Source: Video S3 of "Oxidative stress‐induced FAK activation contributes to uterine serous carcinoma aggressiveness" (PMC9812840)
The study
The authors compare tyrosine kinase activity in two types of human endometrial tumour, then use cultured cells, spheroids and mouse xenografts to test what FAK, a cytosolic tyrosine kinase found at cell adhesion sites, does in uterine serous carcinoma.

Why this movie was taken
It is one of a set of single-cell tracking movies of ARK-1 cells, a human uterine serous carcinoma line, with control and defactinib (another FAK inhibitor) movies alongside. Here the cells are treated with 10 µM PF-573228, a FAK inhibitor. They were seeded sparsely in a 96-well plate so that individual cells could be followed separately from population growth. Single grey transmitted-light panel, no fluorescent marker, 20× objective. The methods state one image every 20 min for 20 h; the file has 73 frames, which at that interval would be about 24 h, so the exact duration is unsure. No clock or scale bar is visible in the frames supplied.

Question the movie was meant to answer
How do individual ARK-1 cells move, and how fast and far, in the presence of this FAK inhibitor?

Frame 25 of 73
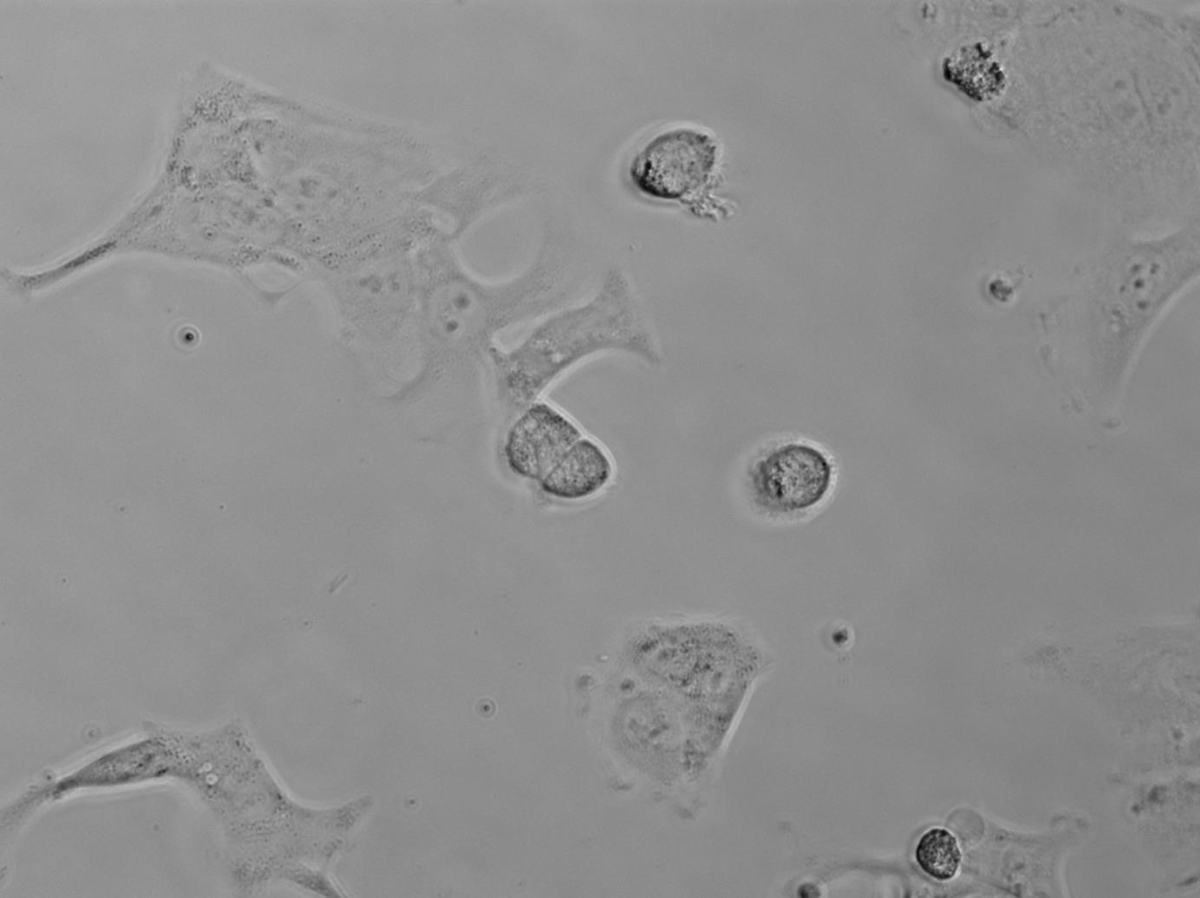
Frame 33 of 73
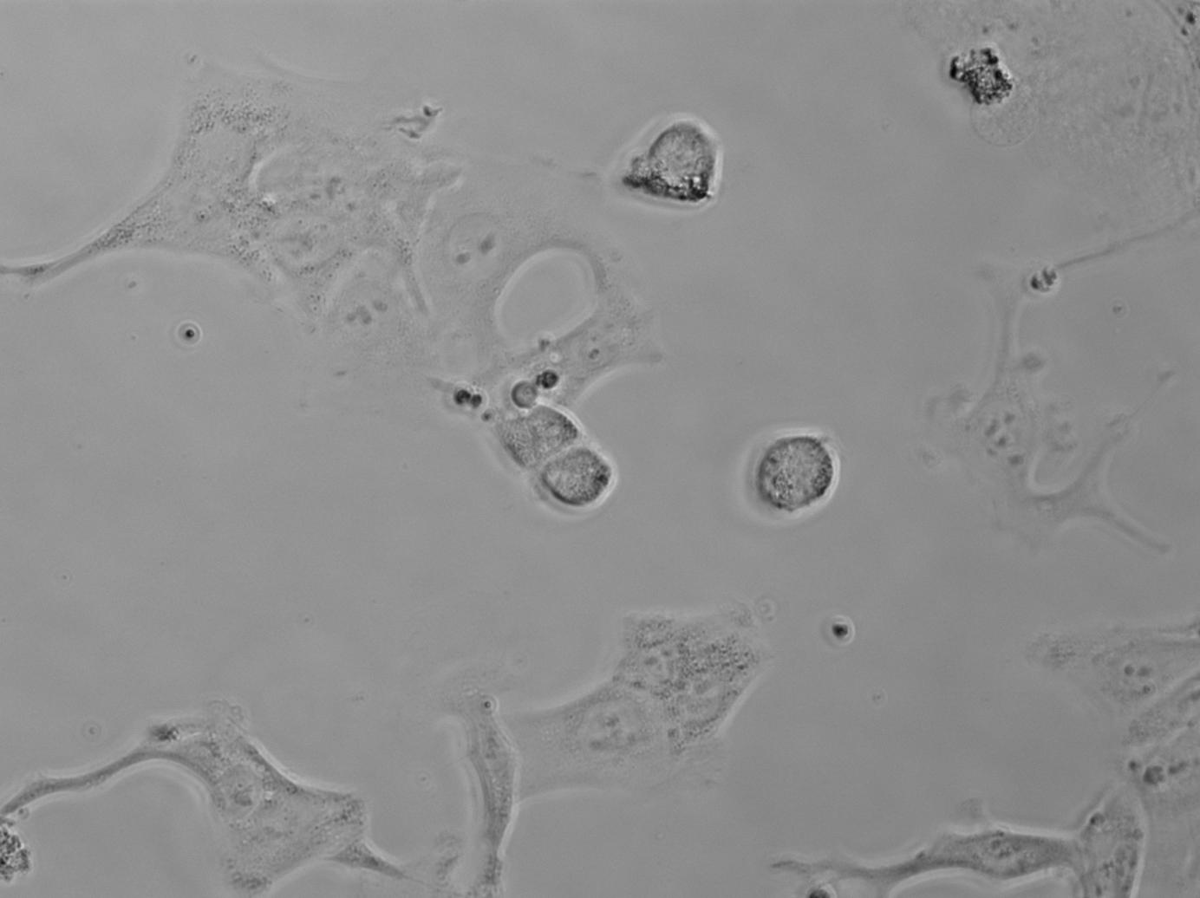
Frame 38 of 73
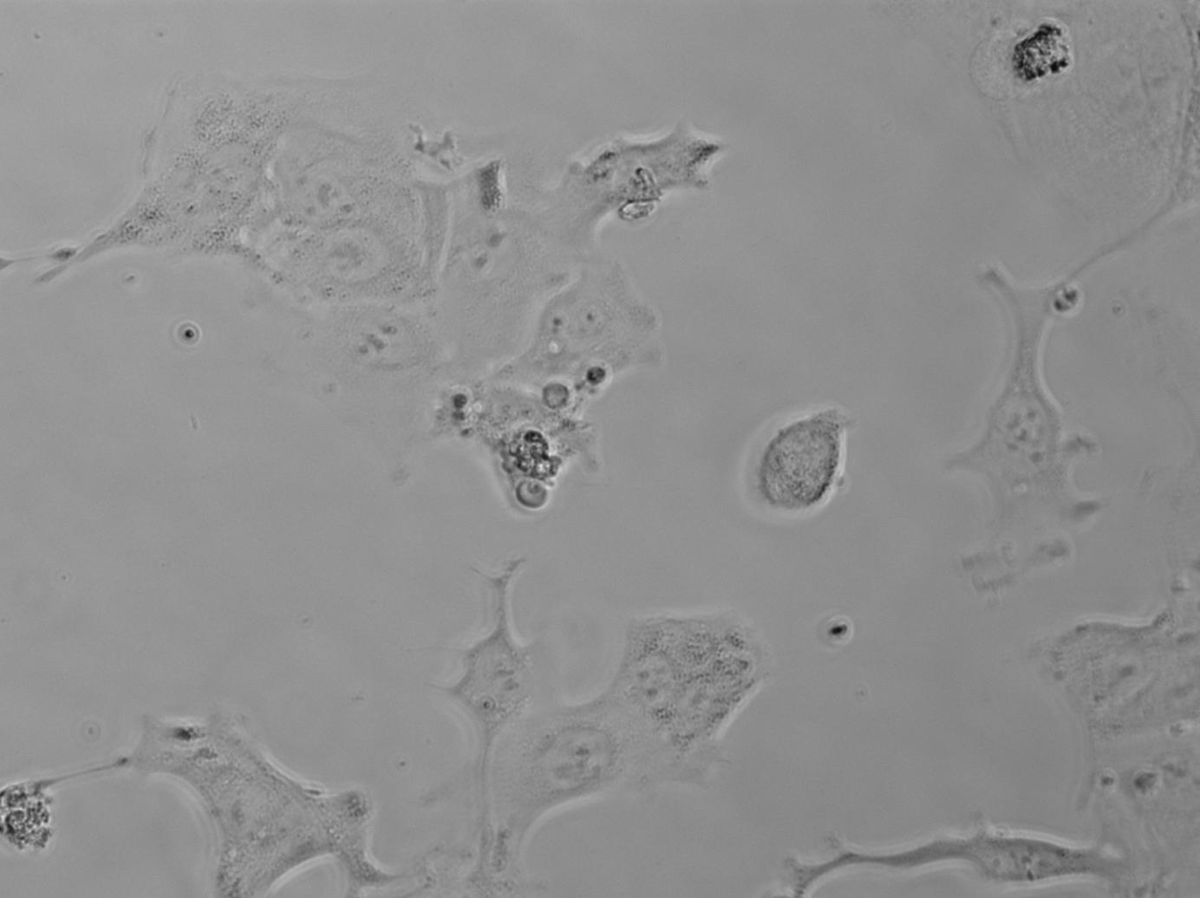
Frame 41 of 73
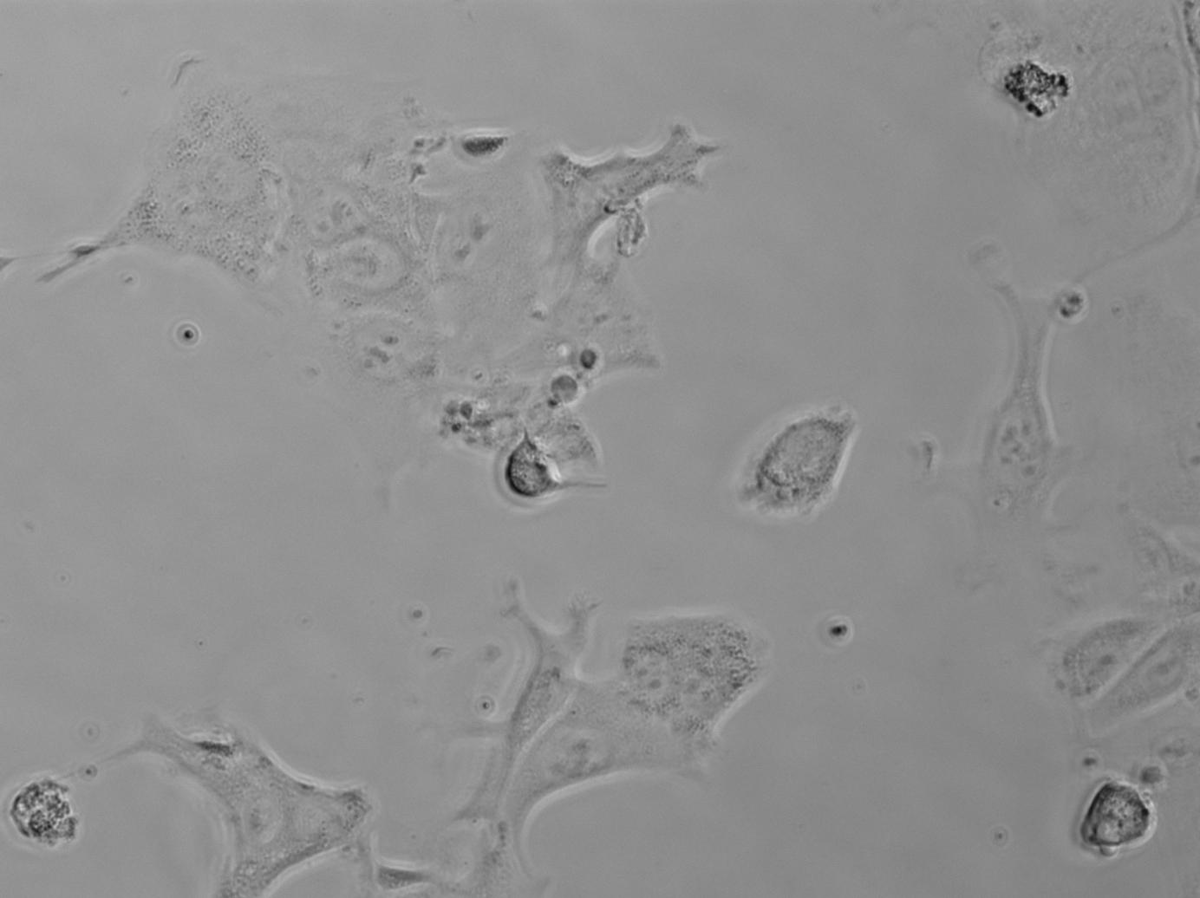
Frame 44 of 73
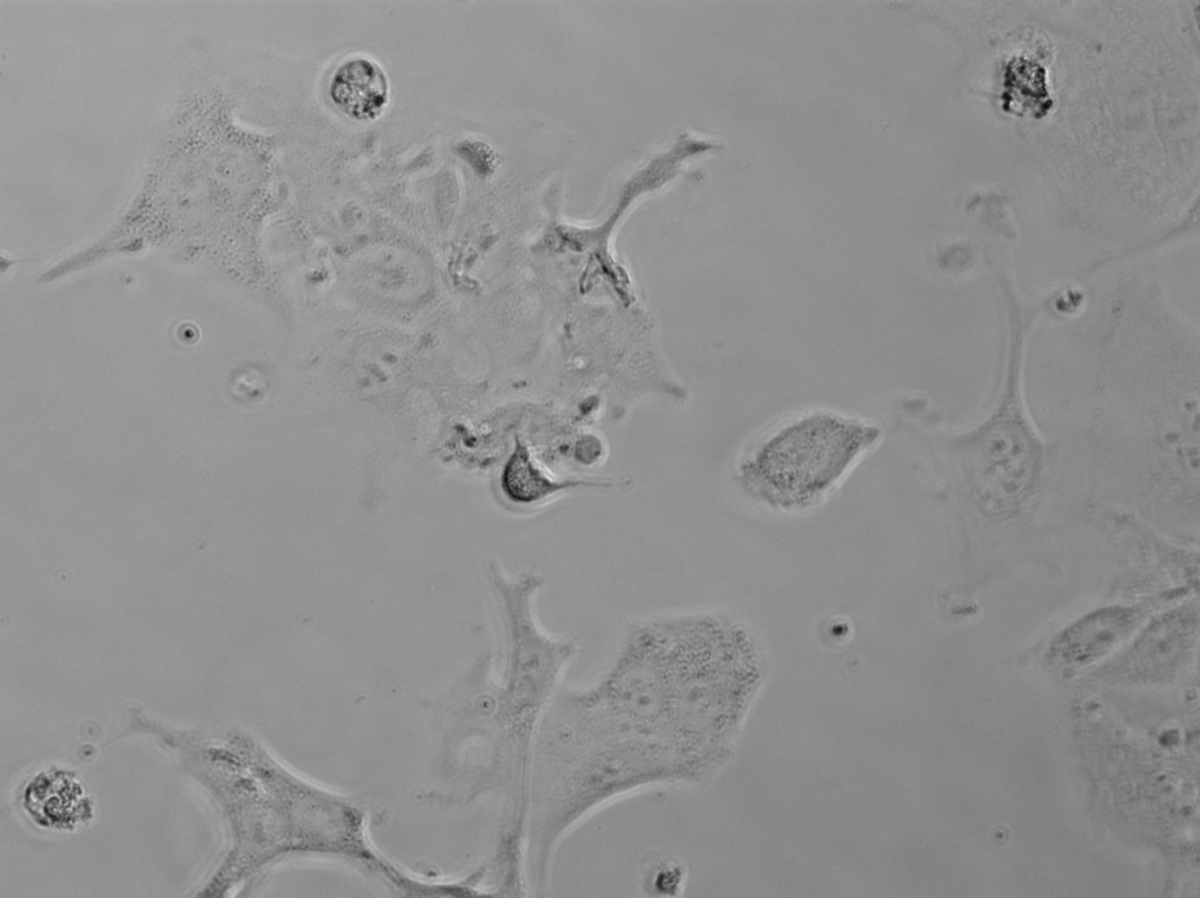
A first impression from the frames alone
Cells that stayed compact for about 11 h leave that state almost together. Seen: the upper-centre cell, the joined pair and the isolated cell keep thick, rounded bodies through frame 33 under constant inhibitor. The upper-centre cell then extends and flattens by frame 35. The pair's upper member flattens from about frame 36, and the isolated cell lengthens by frame 38 and keeps flattening afterwards. At least the isolated cell touches neither of the others at that time, so contact alone does not explain the timing. Known: FAK-deficient cells can compensate through the related kinase Pyk2, and late spreading of sparse cells can follow matrix secretion. Inference: a shared trigger, such as falling active inhibitor, adaptation, matrix conditioning or a disturbance of the well, may release them. With three cells, coincidence is a serious alternative.

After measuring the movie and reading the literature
Rounded cells flattened close together, probably by chance
Two of three rounded, drug-treated cancer cells that seemed to flatten together really did so within about four frames of each other, but the third had been thinning for hours and other cells in the field flattened at other times, so the apparent synchrony is probably chance and no shared trigger is shown.

The tests that would settle this could not be run: onset times from replicate wells, PF-573228 activity over time and a plate log. With one field of a few cells, neither chance nor a shared trigger is proved.

The first reader saw three compact ARK-1 cells leave that state almost together after about 11 h. Two of the three do so distinctly. The upper-centre cell sends out a process at frame 34 and flattens by 35-38. The isolated cell drifts from about 32, then steps at 37-38, its footprint rising from 9,323 to 11,013 px. The upper pair member has no such onset: its contrast falls from the first hours and has levelled by about frames 21-28. Its partner does not visibly spread; a blebbing, then rounded body remains.

Two other non-flat cells in the field flatten at about frames 5-11 and 18-21. With uniform onsets, three within five frames has p = 0.014 for named cells, which counts against chance, but 0.11-0.21 when the best three of five or six are picked. Intensity, focus and position show no step near 34.

None of 4 other movies shows a clear joint release. Defactinib cells flatten at scattered times. A control cluster flattens at about 37-39, so inhibitor is not required for late flattening; that movie's illumination jumps at 36, so a plate disturbance stays open.

Could neighbours be the cue? For the upper-centre cell, enhanced frames show a thin sheet close to its edge at 32-33, and its process heads there at 34. But a kymograph missed the sheet, texture beside the cell was at background in frame 32 along the line measured, and its footprint had grown before that. A defactinib cell flattens after being reached. That makes 2 of 7 examined onsets. The isolated cell, the pair and three defactinib cases do not fit. Contact as cause is untested.

The paper plots only speed and distance for this experiment (Fig. 3D). Its 24 h blot concerns defactinib; PF-573228 was blotted at 1 h. Neighbour effects on spreading are known on gels.

I conclude that separately timed events fell close together, at about 70%. Seen: two near-coincident exits. Untested: any cause.

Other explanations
(a) Shared chemical trigger: falling drug activity or Pyk2 compensation (about 8%). For: cell A and the isolated cell exit about four frames apart. Against: 2 other cells flatten far earlier, the lower pair member does not visibly spread, the upper one thins early. Untested: no PF-573228 blot beyond 1 h; pFAK stays low at 6, 18 and 24 h for defactinib, a different drug.
(b) Plate disturbance near frames 34-38 (about 7%). For: S1 mean intensity jumps 125 to 150 at frame 36 and its cluster flattens at 37-39. Against: no step in S3 or S2; unknown whether the movies were recorded together. Untested.
(c) Neighbour contact or local conditioning as common cause (about 12%). For: cell A, and the S2 fusiform cell. Against: isolated cell shows no visible contact at 28-40; the pair stayed compact while touching each other and the spindle cell; in S2 one small cell elongates before contact, another starts changing before it is touched, and the trio protrudes without visible contact.
(d) Slow first attachment (about 3%): cells were left 24 h before treatment, a sentence naming H2O2 and/or defactinib.

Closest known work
PMC2711623 (opened, passages) is the nearest: on soft linear gels cells keep stiffness-dependent shape unless very close or in molecular contact; on fibrin distant neighbours matter. Same: neighbours alter spreading. Differs: fibroblasts and stem cells on gels, no FAK inhibitor, no single-cell onset times. What would be left as new is contact timing under FAK inhibition, seen in 2 of 7 onsets and not established.
PMC9812840 (opened): source; same cells and drug, slower migration only.
PMC6310885 (abstract only): fast then slow spreading of newly attaching cells. PMC6025627 (abstract only): FAK/PYK2 review. PMC7281094 (abstract only): PF-573228 increases glioblastoma cell size. Eight searches, titles and abstracts, found no synchronous release.

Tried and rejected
Intensity, focus and drift near frame 34: no step in S3. Kymograph for the sheet reaching cell A: did not detect it; texture profile only partial support. Pair segmentation merged with neighbours and debris. Synchronous release in S1, S2, S4, S5: not found. My first wording, that cells flatten mostly when touched, was withdrawn because only 2 of 7 onsets fit, as was calling the isolated cell purely gradual, because its footprint steps at 37-38.

